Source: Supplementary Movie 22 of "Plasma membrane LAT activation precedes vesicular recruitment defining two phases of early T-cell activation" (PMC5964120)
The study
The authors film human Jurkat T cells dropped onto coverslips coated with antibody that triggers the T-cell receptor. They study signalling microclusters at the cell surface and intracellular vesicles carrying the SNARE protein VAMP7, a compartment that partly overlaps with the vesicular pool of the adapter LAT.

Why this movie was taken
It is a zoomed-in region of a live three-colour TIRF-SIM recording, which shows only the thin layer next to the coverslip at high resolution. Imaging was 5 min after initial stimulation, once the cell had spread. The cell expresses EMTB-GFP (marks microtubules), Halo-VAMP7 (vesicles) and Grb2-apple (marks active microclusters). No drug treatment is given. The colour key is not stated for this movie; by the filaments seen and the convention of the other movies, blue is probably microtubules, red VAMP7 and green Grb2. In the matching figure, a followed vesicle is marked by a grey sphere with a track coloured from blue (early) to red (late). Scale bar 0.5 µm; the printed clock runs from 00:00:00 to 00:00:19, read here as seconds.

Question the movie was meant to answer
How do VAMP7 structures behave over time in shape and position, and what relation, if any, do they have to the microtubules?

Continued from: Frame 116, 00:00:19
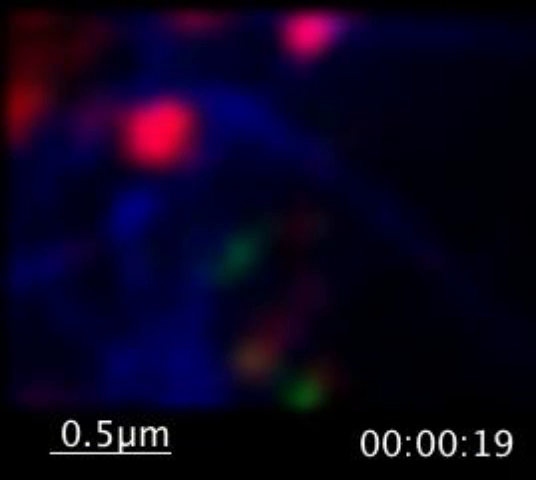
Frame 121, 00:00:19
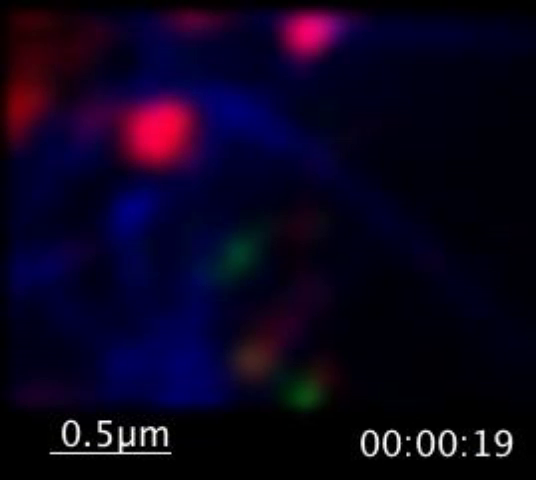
The system shows no resolvable change here: the clock stays at 19 s, and the VAMP7 structures, microtubules and Grb2 clusters keep their shape and place. This is most likely the last recorded time point held on display, so it adds no time to the large body's hold or to the small VAMP7–Grb2 overlap.

The held view does show how uneven microtubule association is at a single moment. The newly appeared VAMP7 body at the upper edge overlaps microtubule signal along one side, whereas the large compact body mainly borders the end of the curved filament and is separated from the segment below by a narrow dark gap. One-sided contact is possible, but an unlabelled tether such as actin could equally hold it. The faint VAMP7 streak leading to the Grb2 pair has no clear filament beneath it.

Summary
In this activated Jurkat T cell, a pliable VAMP7 compartment shares the thin cytoplasm behind the stimulated membrane with a shifting microtubule mesh and Grb2 microclusters that strengthen and fade individually. From 0 to 5 s, a weakly labelled VAMP7 tubule about 0.5 µm long bends and pivots with little displacement. A faint microtubule lies 0.1–0.2 µm from it at first and touches its tapered half by 3 s. By 6 s, the tubule has probably swung around into a strongly labelled, drop-shaped body farther along that filament. From 6 to 11 s, the body moves about 0.85 µm net, past a crossing and onto the far limb of an arched microtubule, stretching a tail and recoiling at 11 s. This fits motor pulling, but no motor is labelled. From 11 to 19 s, it stays within about 0.15 µm near microtubule ends and crossings while its corners and tails extend and retract, and it is compact by 19 s. Small VAMP7 vesicles appear and vanish within seconds, some touching Grb2 clusters. No fusion or LAT delivery is shown.

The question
The movie answers the question partly. It shows clearly that VAMP7 structures are dynamic: one apparent structure passes from bar (0 s) to drop (6 s), egg (11 s), squared body with a tail (16 s) and compact body (19 s). Its mobility is mixed, with pivoting, a directed run at about 0.2–0.35 µm per second and a long hold. For this structure the microtubule relation is closer than its brightest moments suggest: contact with a weak filament from about 3 s, a route past the crossing onto an arched filament, best alignment at 9–10 s, and flank contact at 11–16 s. At 7 s its middle spans a gap between filaments, and contact is doubtful at 19 s. Many small vesicles show no clear filament, and in so dense a mesh, nearness alone is weak evidence. Without drug treatment, a motor label or tracking of many vesicles, the movie cannot show dependence on microtubules, and the one-second gaps leave the identity at 5–6 s inferred.

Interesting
First, the VAMP7 signal of the tubule roughly doubles between 5 and 6 s, at the start of its run. Regathering of visible membrane alone would not do this; the body may move closer to the coverslip, as TIRF signal depends on depth, or another vesicle may join or replace it. I am fairly sure of the change, not its cause. Faster imaging with a depth-independent volume marker would separate these.

Second, the VAMP7 body stretches, recoils and then holds while extending short tails. This could reflect a motor pulling against a tether, perhaps actin, or opposing motors; in a purified system, kinesin and dynein on one vesicle suffice for runs, pauses and reversals [PMC10662051]. Confidence is moderate for the behaviour and low for the mechanism. Labelling actin, kinesin and dynein, then acutely inhibiting each, would test it.

Third, small VAMP7 structures keep returning to, or remain at, one spot beside the lowest persistent Grb2 cluster, with VAMP7 signal there at every time point from 7 to 19 s. Yet VAMP7 and Grb2 overlap in that part of the region hardly more than when their time points are mismatched, so a shared location is better supported than timed contact. Confidence in a signalling role is low. Many more cells would test for preferred sites, and a pH-sensitive VAMP7 reporter with labelled LAT would test fusion and delivery.

